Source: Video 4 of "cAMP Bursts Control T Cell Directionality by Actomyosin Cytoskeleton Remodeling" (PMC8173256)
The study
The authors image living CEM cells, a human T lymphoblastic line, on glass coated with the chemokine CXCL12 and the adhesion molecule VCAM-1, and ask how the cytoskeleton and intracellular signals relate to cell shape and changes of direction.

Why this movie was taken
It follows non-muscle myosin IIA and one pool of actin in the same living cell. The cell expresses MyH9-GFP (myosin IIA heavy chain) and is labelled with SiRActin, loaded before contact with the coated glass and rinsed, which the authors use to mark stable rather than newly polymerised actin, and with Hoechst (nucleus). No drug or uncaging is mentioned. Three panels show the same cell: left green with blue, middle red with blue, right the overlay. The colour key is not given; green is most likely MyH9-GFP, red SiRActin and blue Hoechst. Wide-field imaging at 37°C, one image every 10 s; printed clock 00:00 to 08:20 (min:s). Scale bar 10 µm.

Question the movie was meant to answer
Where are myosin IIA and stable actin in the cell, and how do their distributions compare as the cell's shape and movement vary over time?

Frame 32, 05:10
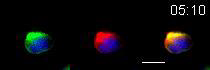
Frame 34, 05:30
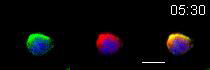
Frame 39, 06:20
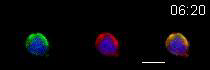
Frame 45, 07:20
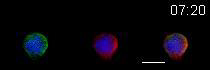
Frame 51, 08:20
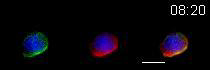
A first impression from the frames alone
The protrusion site also moves round the cell, keeping ahead of the contractile band, like a circus movement. The notes follow the contractile sector, but the protruding site seems to move with it. Frames: while the cap spreads along one flank (05:10-05:30) the bulge lies just ahead of the band. The band enters and absorbs it (05:40-06:00). A pointed extension then appears further round in the same sense (06:00-06:20), a broader SiRActin-filled lobe emerges further on (07:00-07:30), and by 07:50-08:20 the lobe lies at the next corner with a new contractile band on its trailing side. Established: rotating blebs (circus movements) occur in some embryonic and detached cells, where cortex re-forms on one side of a bleb while membrane keeps detaching on the other. Inference: band and lobe could be one travelling unit, with contraction closing the trailing side and pressure opening the leading side. This would turn the cell's axis without travel and explain why no front lasts. These may instead be three separate protrusions whose order matches by chance.

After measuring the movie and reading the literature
A bulge creeps around a stalled T cell
In one of four T cells measured, a small bulge slid about a quarter of the way round the edge over two minutes, with the band of contractile protein turning the same way while the nucleus did not; what drives it is untested.

The reader proposed that the soft, protruding part of this T cell travels round its edge ahead of the myosin IIA/stable-actin band, like a rotating bleb. The tests that would settle this (a membrane marker, faster imaging, signed angles in many cells) cannot be run on these files, and two that could be run went against the strict version: the gap between lobe and band is not constant (about 80 to 150 degrees), and the sector of net advance stops turning after about 06:10, often lying nearly opposite the band as in ordinary polarity.

What is seen is narrower. In 1 of 4 cells measured, one lobe, poor in myosin and nucleus signal but filled with SiRActin, slides clockwise from about 311 to 217 degrees between 06:20 and 08:20. At the stricter threshold it is lost for three frames, so its identity there is less certain. Myosin and SiRActin turn the same way, about 115 degrees over 04:30-08:10. The retracting edge does so overall, with pauses and inconsistent last frames.

The cell is not simply spinning in the plane: nuclear texture turned only a few degrees, and the same test recovered an added rotation. The texture followed the nucleus during crawling, so it is not a compression pattern. Out-of-plane rolling is not excluded.

Within this cell, 1 of 2 lobes travelled. The bulge at 05:20-05:40 was absorbed and the next appeared about 60 degrees on. One of two axis changes was gradual; the earlier was a flip of about 180 degrees.

It did not repeat: 0 of 3 other measured cells in Videos 3 and 7 showed a travelling lobe, and none was seen by eye in Videos 1, 2 and 6. Rim registration gave large turns in those cells too, from actin relocation or weak polarity, so the rim figure alone proves little.

The paper uses the movie for colocalisation and describes axis kymographs (Fig. S2B; legend read, image not viewable). Figs 2 and 3 contain no signed angles. Its mean repolarisation angle of 108 degrees keeps stepwise turning as the main rival. The nearest paper opened is the Dictyostelium 'rotation' pattern of laterally propagating pseudopodia; what is left as new is a T cell with myosin IIA turning behind the lobe. Cause and mechanism, including membrane detachment, are untested. This is a plausible single case of a known kind, and signed angles from the authors' other MyH9-GFP cells would test it.

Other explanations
1. Ordinary stepwise repolarisation (retract, round, extend elsewhere), same sense by chance: about 35%. For: the paper's mean repolarisation angle is 108 deg; the first step is a jump; net advance is mostly stationary after f38 and often nearly opposite the band; four discrete sites in random order share one sense one time in four. Against: the lobe moves in small steps over f44-51, and over f39-51 at threshold 35.
2. True circus movement (membrane detaches ahead, cortex re-forms behind): about 8%. For: myosin-poor lobe with myosin on its trailing flank. Against: SiRActin fills the lobe; lag not constant. Untested: membrane detachment.
3. The cell rolling or spinning bodily: about 5%. For: rim and lobe turn by similar amounts. Against: nucleus does not turn; the old rear corner stays at 145-125 deg in f27-38 whenever detected. A shell turning round an uncoupled nucleus, or out-of-plane rolling, is not excluded.
4. Compression, bleaching or focus making the lobe seem to move: about 5%. Against: two thresholds, averaged panels with different block positions, working positive controls.

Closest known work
Nearest opened: PMC2581918 (passages read). Unstimulated Dictyostelium cells show a 'rotation' pattern, the lateral propagation of pseudopodia, period 2.5-3.5 min. Same: protrusion travels round the edge. Left as new: a T cell, and myosin IIA/stable actin turning in the same sense behind the lobe; one part-turn, which would extrapolate to about 7-8 min per turn.
PMC8173256 (source, read in part): cells repolarise at about 110 deg after retraction; no sense or travel reported.
PMC7028084 (passages read): Arp3-depleted cytotoxic T cells bleb at the leading edge; the passages returned mention no travelling bleb.
PMC9337749 (keyword search): bleb review; no match for circus, rotat or circular.
PMC2808253 (abstract opening only): nocodazole makes T cells bleb with unstable uropod and front.
PMC12849310 (abstract opening only): cortical actomyosin flow in detached Dictyostelium.
Circus movements of embryonic cells: from memory; searches in checks returned no paper on them, so they were not compared.

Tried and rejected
Constant lag and continuously turning net advance: both tested, both came out against. Codec pinning as the cause of 'no nuclear rotation': rejected by translation and injected-rotation controls. In-plane rolling: disfavoured.
Not counted as repeats: Video 3 upper cell, cumulative rim 'roll' -238 deg, but polarity often below 0.2 and lobes intermittent; Video 3 lower cell, -95 deg in f56-76, during front collapse and rounding, lobes staying near two poles; Video 7, +90 deg in the other sense, as actin relocates from the upper rear to the retracting front. These also show that rim registration alone can report large turns without a travelling lobe, so the main cell's -116 deg is not by itself evidence of rotation.

